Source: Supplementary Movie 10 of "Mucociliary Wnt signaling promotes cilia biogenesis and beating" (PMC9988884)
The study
The authors use the mucociliary epidermis of Xenopus tropicalis embryos, whose multiciliated cells carry bundles of motile cilia, to ask whether motile cilia take part in Wnt signalling.

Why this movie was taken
To follow GSK3 activity in living motile cilia. Embryos were injected with a GFP biosensor (green) fused to Arl13b, which targets it to cilia. GSK3 phosphorylation marks the sensor for degradation, so GFP is expected to be brighter where GSK3 activity is lower. Animal cap explants (ectoderm) were grown to the equivalent of stage 30 and imaged by confocal microscopy. One multiciliated cell is shown in a single panel. Recombinant WNT3A (2 µg/ml) was added at about 27-30 min, as labelled in the frames ("+ WNT3A"). One frame every 5 min; the printed clock (h:min) runs from 00:00 to 01:25. Z-stacks had 0.38 µm steps; how they are displayed is not stated. No scale bar.

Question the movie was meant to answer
Does the biosensor signal in motile cilia change after WNT3A is added, and if so, where and when?

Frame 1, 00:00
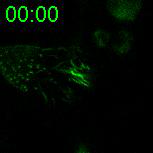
This multiciliated cell belongs to the larval epidermis, where such cells normally move fluid over the surface by beating many motile cilia, each grown from a basal body docked at the apical membrane. Here its cilia carry a GFP sensor, anchored to the ciliary membrane by Arl13b, whose level reflects the balance between supply and GSK3-primed destruction. From other work, Wnt binding to Frizzled and LRP6 inhibits GSK3 (PMC12095580); if that happens within the cilium, less sensor should be phosphorylated and degraded, so GFP should build up. Because this readout depends on protein accumulating, it should lag behind the kinase change itself.

No WNT3A is present yet, so this is the baseline. Most individual cilia are faint, consistent with active GSK3 keeping the sensor low, though low expression or cilia lying out of focus would look the same. One tuft is much brighter, probably because several cilia lie together there, so its brightness alone does not show lower GSK3 activity. A hazy patch with many evenly scattered dots lies to one side of the tuft. It is probably the apical surface of a neighbouring multiciliated cell, its dots being ciliary bases or cilia seen end-on, so it should not be taken as this cell's body. The rounded, blurred signals nearby could be other expressing cells or loose cells. The useful comparison will be this cell's separate cilia over time.

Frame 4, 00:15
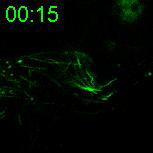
Without added Wnt, the ciliary sensor probably stays near a steady state, with new supply balanced by GSK3-primed destruction. The bright tuft persists at roughly the same intensity while its cilia fan out and change direction. More cilia can be followed along their length than at the start, but this looks like a change in pose and focus rather than sensor build-up, because the cell is also shifting and probably tilting as the explant moves.

A second apical area now separates from the first: at 00:10 the followed cell shows its own faint curved rim above the tuft while the dotted patch is still in view. The patch then withdraws to the edge of the field as the tuft moves the other way. The dots therefore belong to a neighbouring multiciliated cell, probably as ciliary bases or cilia cut in cross-section, and their loss reflects that cell leaving view.

Motile cilia in this epidermis beat close to 20 times per second in high-speed recordings, so frames 5 min apart cannot resolve a stroke. The tuft's sharp outlines and slow rearrangement suggest that these cilia are slowed or held together, perhaps entangled. A WNT3A response will have to exceed this baseline variation.

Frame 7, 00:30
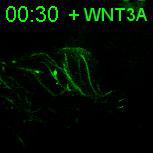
The cell's sensor shows no clear general rise yet, as expected if WNT3A has only just arrived: receptor signalling and GSK3 inhibition may have begun, but GFP must still accumulate. What changes is mainly geometry, and most of it precedes the ligand. The cilia spread into long, separate shafts that run from a curved, finely toothed rim, probably the apical surface with its row of ciliary bases, and converge toward their far ends. The bright tuft dims as its cilia separate, supporting overlap rather than locally low GSK3 activity as the source of its brightness. The rim also becomes clearer before WNT3A, so its signal cannot be credited to Wnt. By 00:25 the cell's total signal is already about 1.6 times that at 00:00, simply because more shafts are in view.

At 00:30 fewer shafts are visible, probably because adding the ligand or continued drift shifted the focus. One cilium, more evenly labelled at 00:25, carries a compact bright swelling, which could be a membrane bulge, a folded tip or crossing cilia; one frame cannot decide.

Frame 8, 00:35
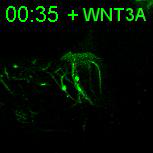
The cilia now concentrate the sensor at discrete spots along their shafts, rather than brightening evenly. The swelling seen at 00:30 persists, rounder, partway along what looks like the same cilium, which makes a chance crossing less likely. Two more bright spots appear on the central bundle, one round and one elongated, where the sensor was fairly smooth before, while the separate shaft at the cell's far edge is little changed.

Within minutes of WNT3A, this could be early, local GSK3 inhibition sparing sensor from destruction. However, cilia generally make little or no protein themselves, so such fast focal gain more likely involves delivery or redistribution of existing sensor, perhaps into membrane bulges. Stress from handling or light, or coiled tips, could do the same.

The rim has opened into a densely dotted patch with shafts emerging from it, supporting its identity as the apical surface with ciliary bases. Its larger area reflects tilt, not more sensor.

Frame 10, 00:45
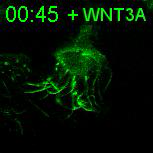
About 15-18 min after WNT3A, the cell shows its first broad gain in signal, but most of it lies in the apical region and cytoplasm and in the number of cilia in view. Before it, at 00:40, the sensor remains focal: the swellings multiply to several compact spots on the cilia, and the apical patch is still dim. By 00:45 the cell's total signal has doubled, the patch is broad and hazy, and long cilia fan toward the neighbouring cell, with a bright tangle at the end of the central bundle.

Such a step is fast for protein accumulation, and the cell has clearly tilted or changed focus, exposing more surface and more cilia. The separate shafts are the fairer guide: a typical one is hardly brighter than before WNT3A, although the brightest quarter now exceed that range, so GSK3 inhibition may only be starting to spare sensor. The neighbouring cell's cilia stay as faint as before, which argues against a general change in image brightness, but they may lie out of focus. The swelling, which lay nearer its cilium's tip at 00:40, is now blurred and dim, supporting a focus shift. The far-edge cilia also stay faint. Haze beyond the apical surface could mean a cell-body response or newly exposed cytoplasm.

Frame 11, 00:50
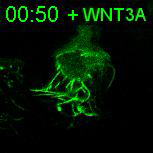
The cilia themselves now carry clearly more sensor, about 20-23 min after WNT3A. A typical separate shaft is roughly twice as bright as before the ligand, with no increase in apparent thickness that would point to bundling. Several shafts are bright from near the apical margin outward, including segments close to their bases that were faint or interrupted at 00:45. This fits GSK3 inhibition sparing sensor while the cell keeps supplying it through the ciliary base. However, the cilia have also swung into a crossing mesh, and better focus or overlap would brighten them too.

The apical interior does not brighten along with the shafts; it looks smoother and darker inside a thin rim, so the change favours cilia over this region. Haze beyond the rim is broader, so a cell-body contribution remains possible. A swelling is sharp again, now at what looks like a cilium's tip; if it is the same one, its dimming at 00:45 was largely loss of focus. The far-edge cilium and the neighbouring cell's cilia remain faint, so the response, if real, is uneven.

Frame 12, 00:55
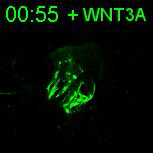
The cilia keep a high sensor level for a third frame, about 25-28 min after WNT3A, which fits continued GSK3 inhibition better than a momentary flash. They have also gathered into compact, partly crossing bundles, and the long shafts that reached toward the neighbouring cell are no longer seen, so overlap must add to the brightness. The two slender arching cilia at the bundle's edge are a fairer guide: they remain clearly labelled, but not obviously brighter than comparable shafts at 00:50.

The cell-body haze almost vanishes within 5 min, while scattered dots, probably cilia cut across, replace the smooth apical interior. The neighbouring cell's signal fades too, so the focal plane has probably moved off the cell bodies rather than the sensor being destroyed there. The haze I considered a possible cell-body response at 00:45-00:50 was therefore probably mostly exposed cytoplasm, and the stronger cilia-to-body contrast now cannot by itself show cilium-specific signalling. The tip swelling can no longer be identified with confidence.

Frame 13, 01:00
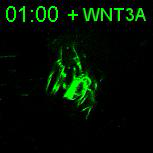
About 30-33 min after WNT3A, the cilia hold the strongest sensor signal so far while the cell body is almost dark, as expected if GSK3 stays inhibited and sensor keeps accumulating in cilia. The peak lies where the open mesh of crossing cilia has closed into a dense, slab-like bundle with looped shafts beside it. The bundle is so bright that single cilia cannot be resolved and the display is probably saturated, so overlap and accumulation cannot be separated there.

The separate cilia are the better test: the slender shafts at both sides of the cell remain clearly labelled but gain little over 00:55, so most of this step is probably bundling. Many dots over the apical region have given way to long shafts running through it, supporting their reading as cilia cut across that now lie along the imaging plane. The sustained signal over four frames still favours a real rise after WNT3A, but its size remains uncertain.

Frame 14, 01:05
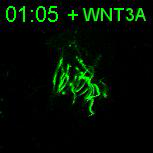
The cilia keep a high sensor level about 35-38 min after WNT3A, now visible in many separate shafts rather than one mass, which fits GSK3 remaining inhibited in cilia. The dense slab of 01:00 has opened into curved, looped and crossing cilia. Its loss within 5 min, while its neighbours stay bright, is better explained by unbundling than by renewed sensor destruction, so the 01:00 peak came largely from overlap, or possibly from cilia sweeping during the scan.

The separate cilia are more informative: the shaft at the cell's outer edge is labelled over a longer stretch and looks somewhat brighter than at 01:00, although better alignment with the focal plane could do this. The cell body stays nearly dark, so no comparable rise is seen there, but the plane may still miss it. One arm has become a row of dots, probably ciliary bases or cilia cut obliquely, though patchy sensor along a shaft is possible.

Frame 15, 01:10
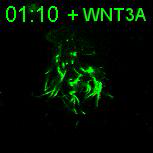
About 40-43 min after WNT3A, the cilia still carry high sensor, which fits GSK3 staying inhibited, but there is no clear further rise and the signal may be nearing a plateau. The cell's cilia have regrouped into several tufts, with bright, merged stems and thinner, splayed ends. The brightest parts are where shafts converge, so overlap again sets the peaks, while the individual splayed cilia are no brighter than separate shafts at 01:05.

The long outer-edge shaft is no longer continuous, and only dots, short pieces and thin, fainter cilia lie on that side. The slight brightening I noted there at 01:05 was therefore probably better alignment with the focal plane. The dotted arm has also gone, while new dots and short dashes appear elsewhere, which favours cilia cut obliquely, or moving during the scan, over fixed patches of sensor. The cell body stays nearly dark, with only faint haze, so the retained signal is still mainly ciliary.

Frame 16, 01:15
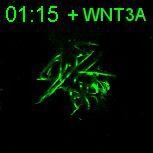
About 45-48 min after WNT3A, the cilia retain high sensor without a clear further rise, which fits a new, higher balance between supply and reduced GSK3-primed destruction. Many cilia have left the merged tufts of 01:10 and lie as long, straight shafts crossing the cell in several directions. Thin shafts that appear separate are labelled almost continuously over long stretches, so the retained signal does not depend on overlap alone, although lying flat in the focal plane also helps. The thickest shafts are probably still small bundles, and one compact tuft remains very bright.

This fairly even labelling argues against lasting hotspots of low GSK3 activity along the shafts. The tufts' dispersal within 5 min also weakens my 00:15 suggestion of entanglement: these cilia probably associate only transiently, while their sharp outlines still suggest slow or paused beating. The cell body remains almost dark, but the focal plane may miss it.

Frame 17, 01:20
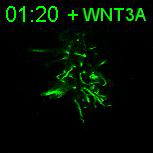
About 50-53 min after WNT3A, the cilia still carry sensor, but the cell's signal begins to fall: its total drops by about a sixth and typical separate shafts dim slightly. The long shafts of 01:15 have given way to short pieces, dots, a hooked cilium and a fan of shafts on one side. Many remaining pieces are still bright, so much of the loss is probably cilia tilting out of the imaging plane. Photobleaching is a second explanation: the authors attribute the fall after 01:15 to it because untreated controls, not shown here, dim too. Either is simpler than GSK3 recovering and the sensor being destroyed, although that cannot be excluded.

Several cilia now have zigzag outlines, and one thick tuft has a comb-like, ragged edge, as expected if they move while the confocal scans line by line. My suggestion of slow or paused beating therefore cannot apply to all cilia; some are probably beating now, which makes brightness harder to compare. One short shaft ends in a bright knob, perhaps a tip swelling or a cilium turning through the plane. The cell body remains nearly dark, so still no matching rise is seen there.

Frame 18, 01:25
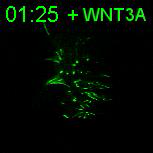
About 55-58 min after WNT3A, the cilia still hold sensor, but the gain is no longer visible: the cell's total signal and the brightness of its separate shafts are back in the range seen before the response. The authors attribute this fall to photobleaching, because untreated controls, not shown here, dim too. Bleaching alone does not easily explain its abruptness here, since separate shafts did not dim over the first 30 min and signal then held until 01:15. Some GSK3 recovery and renewed sensor destruction cannot be excluded.

Motion probably adds to the loss. Nearly all the long shafts, including the curved ones of 01:20, have become short dashes and dots, many in roughly parallel rows on one side, and neighbouring scan lines match less well than in any earlier frame. Cilia beating while the confocal scans line by line would be cut up this way, as would cilia crossing the imaging plane obliquely. Sensor breaking into patches in so many cilia within 5 min is less likely. The persistent tuft has opened into separate, dimmer shafts that converge at one end. The cell body stays dark.

Overall, the movie fits a ciliary sensor rise clear from about 20 min after WNT3A, with no comparable lasting cell-body rise. Movement, focus and the lack of an untreated control or reference signal within this movie leave its size, and GSK3 inhibition as its cause, unproven here.

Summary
In this multiciliated cell, the ciliary sensor level reflects supply from the cell body, retention on the ciliary membrane by Arl13b, and GSK3-primed destruction. Wnt inhibits GSK3 in other systems (PMC12095580), so the sensor should build up with a lag. Before WNT3A (00:00-00:25), most cilia were faint. One tuft was bright, probably from overlap, since it dimmed as its cilia separated. A dotted patch beside it belonged to a neighbouring multiciliated cell.

WNT3A arrived at about 00:27-00:30. At 00:30-00:40 bright swellings appeared and multiplied on the cilia, without a general rise. At 00:45 total signal doubled, mostly through the apical region and more cilia in view. At 00:50 separate shafts became about twice as bright as before WNT3A. By 00:55 the cell-body haze had faded, probably through a focus shift, while the cilia stayed bright. The densest signal, at 01:00, came largely from bundling; separate shafts stayed well above baseline through 01:15. At 01:20-01:25 the shafts became dashes and dots, and by 01:25 their brightness was back at the pre-WNT3A level. The authors attribute this fall to photobleaching, seen also in untreated controls; beating or tilting probably contributes. The cell turned and drifted throughout, so individual cilia could not be followed reliably.

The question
The movie answers it partly. Sensor signal in separate cilia is higher after WNT3A, clearly from about 00:50 (20-23 min after addition) to 01:15-01:20, at roughly 1.5 to 2.5 times the level of 00:00-00:30. The best evidence is separate shafts, because the 00:45 rise in total signal is mostly apical haze and newly exposed cilia, and the 01:00 peak is inflated by overlap. The cell body shows no comparable lasting rise, although its haze at 00:45-00:50 and poor focus later leave a response there open. Far-edge cilia and the neighbouring cell's cilia stayed faint at 00:45-00:50, which argues against a general brightness change but could mean an uneven response or poor focus. The timing fits GSK3 inhibition in cilia, but one moving cell, with no untreated control, GSK3-insensitive sensor or reference fluorophore in this movie, cannot prove it.

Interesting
1. Swellings formed on cilia around WNT3A addition and multiplied by 00:40. They could be membrane bulges, stalled cargo or coiled tips, and may reflect handling stress. I am fairly sure of the structures, but unsure of any Wnt link. Test: add vehicle alone, with a membrane marker and an axoneme marker.

2. Cilia changed from long, smooth shafts to zigzags, rows of dashes and dots (01:20-01:25). Slowed cilia may have resumed beating, or the cell may simply have tilted. A faster beat caused by Wnt is not supported by the paper's own high-speed movies: cilia beat at about 19 per second in the control and 18 with WNT3A, in one movie each. Confidence is low. Test: high-speed imaging of the same cell before and after WNT3A, with vehicle and GSK3-inhibitor controls.

3. Total signal stepped up within one 5 min interval (00:40-00:45), and separate shafts within the next, fast for protein accumulation in cilia, which make little or no protein. Delivery of existing sensor, or better focus, could explain it. Confidence is low to moderate. Test: ratio imaging against a stable ciliary reference, photobleaching of cilia, and blocking protein synthesis or the proteasome.

